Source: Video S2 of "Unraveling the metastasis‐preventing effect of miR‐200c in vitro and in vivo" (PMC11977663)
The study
The authors compare human breast cancer cell lines with and without miR-200c, in mice and in several culture assays of collective and single-cell migration. One assay is the scratch assay: a confluent layer is scratched and cells at the edge of the free space are filmed.

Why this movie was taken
It shows wild-type MCF7 cells, an epithelial line that naturally expresses miR-200c; the comparison is an MCF7 miR-200c knockout, filmed separately. Nuclei are labelled with the live DNA dye siR-DNA (white) and imaged on a confocal microscope with a 10× objective, one frame every 5 min. The analysed period is 14 to 24 h after scratching, because MCF7 cells tended to be stacked on one another by the scratch. Yellow lines are cell trajectories from the Fiji plug-in TrackMate; the red circles are not explained but are probably its detected spots. Single panel; no clock, label or scale bar in the frames.

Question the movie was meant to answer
How do individual wild-type MCF7 cells move near a scratch, and do any enter the free space?

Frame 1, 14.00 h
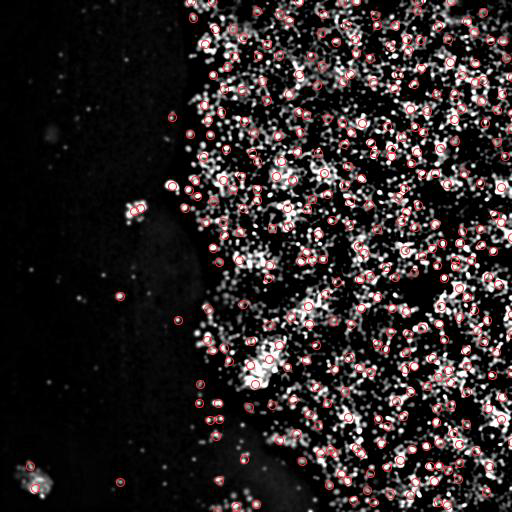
This is a sheet of MCF7 cells, luminal breast cancer cells that remain epithelial, with one flank opened by a scratch. In other work, miR-200c represses ZEB1 and ZEB2, which would otherwise silence E-cadherin, so cells that express it tend to keep firm junctions. Scratching takes away neighbours on one side. Edge cells can then polarise, extend Rac- and actin-driven lamellipodia and pull on the cells behind them, but strong adhesion favours advance as a connected sheet and holds back single-cell escape. The movie tests how far these wild-type cells move individually and whether any leave the edge, as a baseline for the knockout. siR-DNA reports only nuclei, so protrusions and junctions must be inferred from nuclear movement.

At 14 h the sheet is still densely packed up to an uneven margin, and the free space is largely empty, so the wound is far from closed here. The intensely labelled clusters within the sheet are probably cells heaped up by the scratch, though condensed chromatin in dying or dividing cells would also stain strongly. A few single nuclei and small clumps lie beyond the margin. They may have migrated or been left by the scratch; one time point cannot tell, and no trajectories have built up yet.

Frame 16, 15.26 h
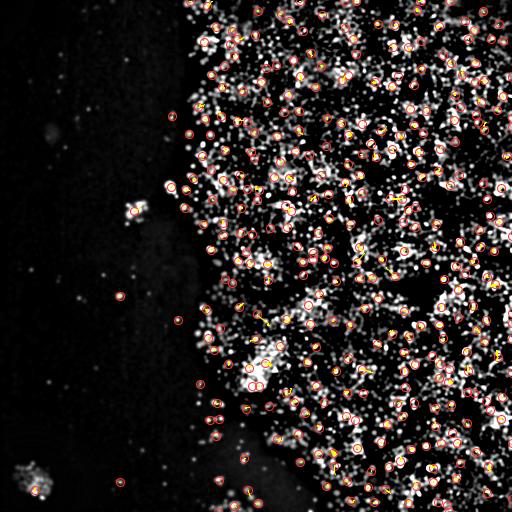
The wild-type edge cells are already creeping into the scratch: over these 75 minutes the upper and middle margin gains up to about half a nuclear diameter, and nuclei within about five diameters of the edge shift outward by roughly a third of a diameter on average. The next several rows drift the same way but much less, and deeper nuclei show no net movement toward the gap. This fits attached front-row cells spreading onto bare ground, probably by lamellipodia, and pulling weakly on those behind. In the interior most trajectories still fit within a nucleus and share no direction, as expected of crowded cells jostling among the same neighbours. A few longer interior tracks appear abruptly and then stop growing, so some may be the tracker switching between adjacent nuclei.

The gap within the sheet stays open. The single small bodies beyond the edge hold their positions, which favours remnants left by the scratch over active migrants. The large detached clump loosens slightly and one of its nuclei shifts toward its rim, so its cells may be alive and starting to spread. No cell visibly leaves the edge alone.

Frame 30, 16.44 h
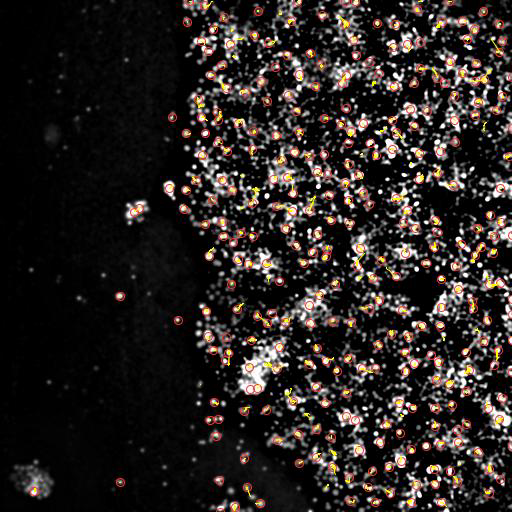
The edge cells keep advancing as an attached front: 2.4 h into the analysed period the upper margin lies about one nuclear diameter farther into the scratch than at 14 h, the middle margin about half a diameter, and much of the lower margin has barely moved. The rows behind now drift outward too, about half as fast or a little more, while nuclei more than about a dozen diameters back show almost no net motion. In other epithelia, followers pull on and help select leaders over a limited distance (PMC6110746); here a short reach of junctional pulling, or of free space opening behind the front, would give the same gradient.

Inside the sheet, most tracks span only a nucleus or two, and many are kinked or fold back, so interior cells probably push and pull without persistence. The few long, straight segments may be tracker jumps between crowded nuclei.

The single small bodies in the scratch do not move although nothing obvious restrains them, so adhesion to neighbours cannot explain their stillness; many are probably dead. In the large clump, one nucleus continues to edge slowly toward the rim. No cell visibly leaves the margin alone.

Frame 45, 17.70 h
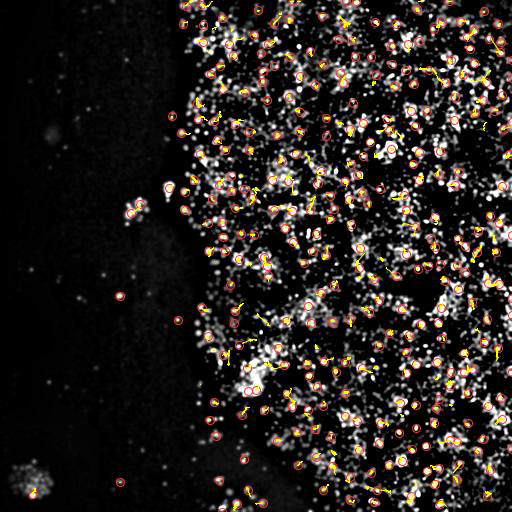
The attached front keeps creeping outward, now most clearly along the middle margin, where edge nuclei shift by about a third of a nuclear diameter on average; some single nuclei along the upper margin move by up to about a diameter and trail short tracks that lead back into the sheet. The rows just behind continue to drift outward at about half that pace or more, and deeper nuclei still share no direction. Because the leading nuclei stay next to the sheet, this looks like spreading of attached cells rather than escape, although siR-DNA shows neither the protrusions nor the junctions.

The heaped cluster near the lower margin keeps its length and loses a little of its intense area, with a thinner waist, rather than contracting into a compact mass. Cells may be leaving the heap, settling out of the focal plane or dying; the nuclei cannot separate these.

The single small bodies farther out stay fixed. In the large detached clump the nuclei become easier to tell apart and one shifts about a third to half a diameter toward the rim, so this clump seems to be spreading slowly. No cell visibly enters the free space on its own.

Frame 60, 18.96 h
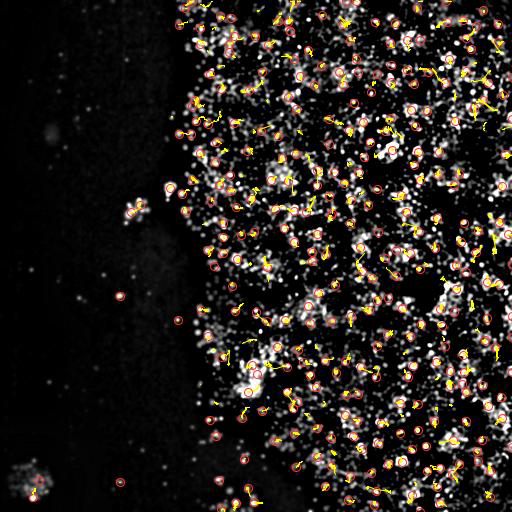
Halfway through the analysed period, the upper margin has gained roughly two nuclear diameters since 14 h, and its edge nuclei still move outward by about a fifth of a diameter per 75 minutes. The rows just behind follow at about half that speed, slower than before, so recruitment is shallow and weakening rather than absent. Inside the sheet, tracks stay short, kinked and unaligned; their growing density need not mean faster movement, because finished trajectories remain displayed.

At the upper margin, an edge nucleus comes within about two diameters of a faint, elongated small body lying in front of it, which begins to dim by the end. A second faint body farther out keeps its signal and place although the tracker drops it, so that loss says nothing about its fate.

The heaped cluster continues to lose intense area. The large detached clump broadens, and its leading nucleus moves about half to two-thirds of a diameter to the rim, which looks like cells spreading from a pile onto the substrate. The other isolated bodies stay put, and no cell visibly leaves the sheet alone.

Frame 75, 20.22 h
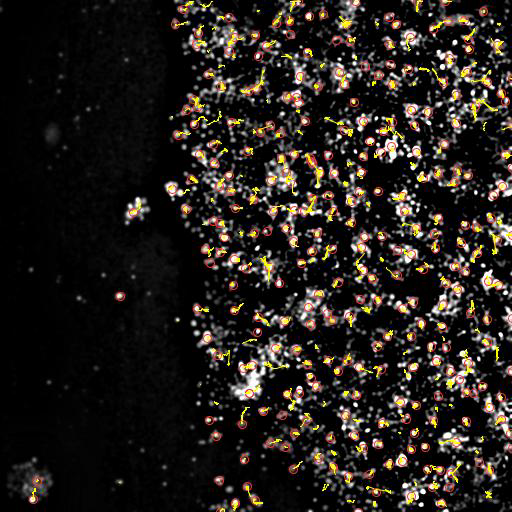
The edge cells continue outward and now meet bodies lying in their path. One edge nucleus reaches the small clump just outside the upper margin at about 19.5 h and stays pressed against it, so these cells are probably in contact. Nearby, two faint small bodies that had been still for hours are drawn about half to one nuclear diameter toward advancing edge nuclei. The first began to move while the nucleus was still about two diameters away. The cell front therefore probably reaches well ahead of its nucleus and carries adherent material rearward or starts to engulf it; siR-DNA cannot show which.

Edge nuclei move outward by about a fifth to a quarter of a diameter on average, and the next rows follow at less than half that speed, so junctional pulling or loosening of the crowd reaches only a short way back. Inside, a few tracks lengthen without shared direction.

One nucleus at the lower margin, below the heaped cluster's outer flank, moves outward by about a diameter through sparsely occupied ground. The other isolated bodies stay fixed; one loses its marker yet remains visible in place.

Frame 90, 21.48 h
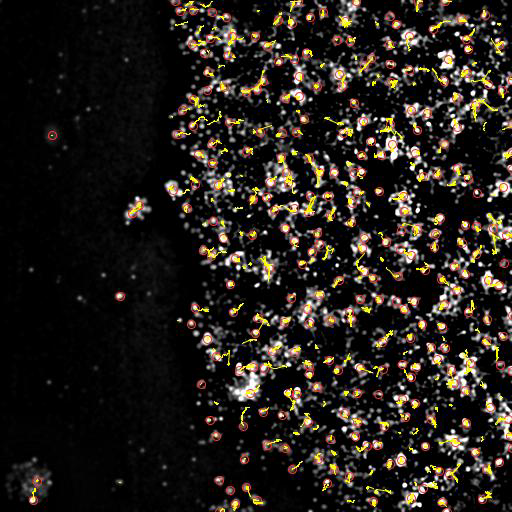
The edge cells continue their slow spreading, about a fifth of a nuclear diameter on average, but the rows behind now follow only faintly, so the pull on the sheet is fading. The edge nucleus that met the small round clump remains pressed against it while the clump broadens slightly; lasting contact is more likely than a chance approach.

At the lower margin, one nucleus becomes the fastest clear single mover: it advances by nearly two diameters, reaches a small body that had been still since the start, and its signal merges with that body's at about 21.2 h. It keeps dimmer nuclei within about two diameters, so it is an edge cell running ahead over sparse ground rather than a clear escapee. At the middle margin another long-still body begins to shift toward an edge nucleus nearly three diameters away, again suggesting a cell front well ahead of the nucleus.

A long, straight track inside appears within about 15 minutes and then hardly grows, which suggests linked neighbouring nuclei rather than a run. The upper arm of the heap keeps dimming and breaking from its main mass. Far out in the scratch, a dim, diffuse body keeps its place and signal; its new detection is not an arriving migrant.

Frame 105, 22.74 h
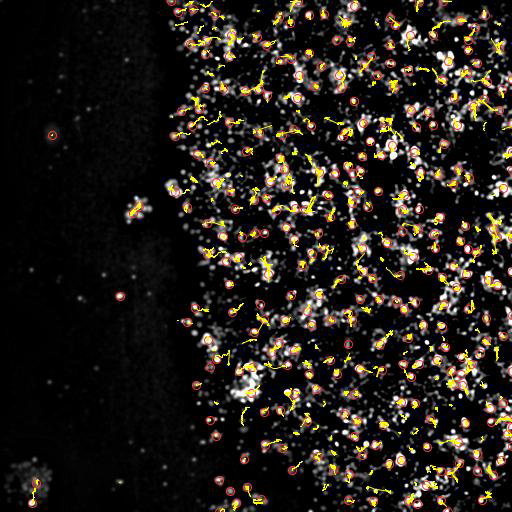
The edge cells continue to creep outward, more slowly than at the start: about a seventh of a nuclear diameter on average along the upper and middle margin, with single nuclei up to about two-thirds. The rows behind hardly follow, and deeper cells jostle without a common direction around the open gap.

At the middle margin an edge nucleus advances while the small body in front of it is drawn about half a diameter back toward the sheet, until the two signals touch at about 22.7 h. The body had been stationary for nearly seven hours, so the approaching cell is the likely cause, probably by rearward transport on its front or early engulfment.

At the lower margin the nucleus that ran ahead moves nearly another diameter outward. Many of its neighbours stay put beside open ground, so free space alone does not trigger movement; many of those small, still bodies are probably remnants.

In the large detached clump, the leading nucleus shifts outward by about half a diameter, continuing a drift it has kept up for hours, but it stays at the clump's rim. Other isolated bodies hold their places, and no cell clearly separates from the sheet.

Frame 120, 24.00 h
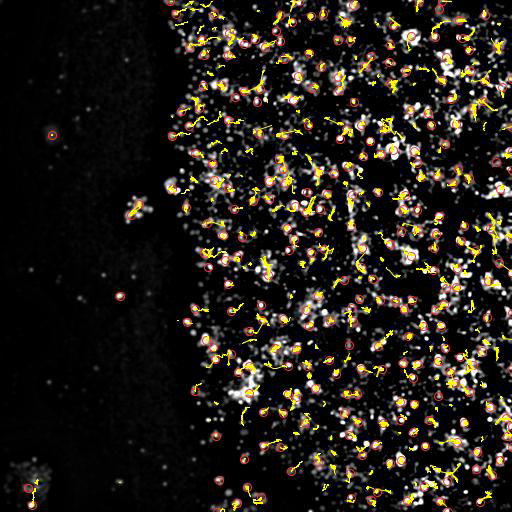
The wild-type cells end the analysed period with an edge that has crept forward while staying attached: the upper margin lies about three nuclear diameters, and much of the middle margin about two, farther into the scratch than at 14 h. In this last interval edge nuclei still move outward by about a fifth of a diameter, but the rows behind barely follow.

The small body met by the edge nucleus at the middle margin merges with its signal by about 23.2 h and is no longer separate. The cell has covered it or perhaps engulfed it.

Deep in the sheet, a loose column of nuclei beside a gap tightens into a narrow strand, perhaps drawn together by adhesion and contraction, so some local movement gathers cells rather than spreading them.

At the lower margin the nucleus that ran ahead turns and moves about one diameter along the margin, with dimmer nuclei close by. It comes nearest to individual entry into the free space, having probably covered about four diameters outward over the ten hours. No other cell does so, and none clearly detaches. This fits strong cohesion with low motility, but only the knockout comparison can address miR-200c.

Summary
MCF7 cells are luminal cells that keep E-cadherin and lack ZEB1 (PMC3219208), so junctions normally bind them into a sheet. A scratch exposes one flank, where edge cells can protrude and pull on those behind. siR-DNA shows only nuclei, so these forces and junctions are inferred.

The edge crept outward from the first hour and somewhat more slowly toward the end. By 24 h the upper margin had gained about three nuclear diameters, much of the middle margin about two, and parts of the lower margin less than one. Nuclei within about five diameters of the edge moved most; the next rows followed at roughly half that speed or less, and less and less with time. Deeper than about a dozen diameters, cells jostled with no net motion toward the gap.

Advancing edge cells met bodies lying in front of them. Several small bodies, still for hours, were then drawn toward the sheet or merged with an edge nucleus's signal. A large detached clump loosened as one nucleus drifted steadily to its rim, and a column of nuclei deep in the sheet tightened into a strand.

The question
Near the scratch, wild-type nuclei move slowly but with a clear outward bias; of those followed for at least four hours along the upper and middle edge, about nine in ten ended nearer the gap. Deep tracks were shorter, more kinked and undirected. Cells enter the free space as an attached front. The nearest to individual entry is one nucleus at the lower margin that probably travelled about four diameters outward over sparse ground, with dim nuclei still close by; I saw no clear detachment. Comparing 14.00 with 24.00 h shows the advance best, and 16.44 h already shows it at the upper margin.

The movie answers the absence of clear single-cell escape fairly well for this field, but interior motion only partly: stacked nuclei and tracker jumps make paths unreliable, and frames before 14 h are missing. In the study's companion nuclear movies, one field each, the knockout edge advanced somewhat farther than the wild type; one field cannot establish the role of miR-200c.

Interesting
1. Small bodies in the scratch began to move toward the sheet while the approaching nucleus was still two to nearly three diameters away. I am fairly sure of the movement. My guess is that lamellipodia reach that far and carry bodies rearward or engulf them. Image actin and membrane, add inert beads to test rearward transport, and use a pH-sensitive dye on dead cells to test engulfment.

2. The upper margin advances while parts of the lower margin stall beside open ground, except for one nucleus that runs ahead. Adhesion, substrate damage or cell health could differ. I am sure of the difference, not its cause. Image E-cadherin and focal adhesions, and repeat with a removable barrier that leaves the substrate intact.

3. The sheet loses about a third to a half of its siR-DNA signal while most small isolated bodies keep theirs, so simple bleaching is a poor explanation. Live cells may export the dye, flatten or leave focus, whereas the bodies are probably dead remnants; my confidence is moderate. The dye can itself cause DNA damage and G2 arrest (PMC5962532), so it may also affect behaviour. Repeat with a histone reporter, a viability dye and z-stacks.

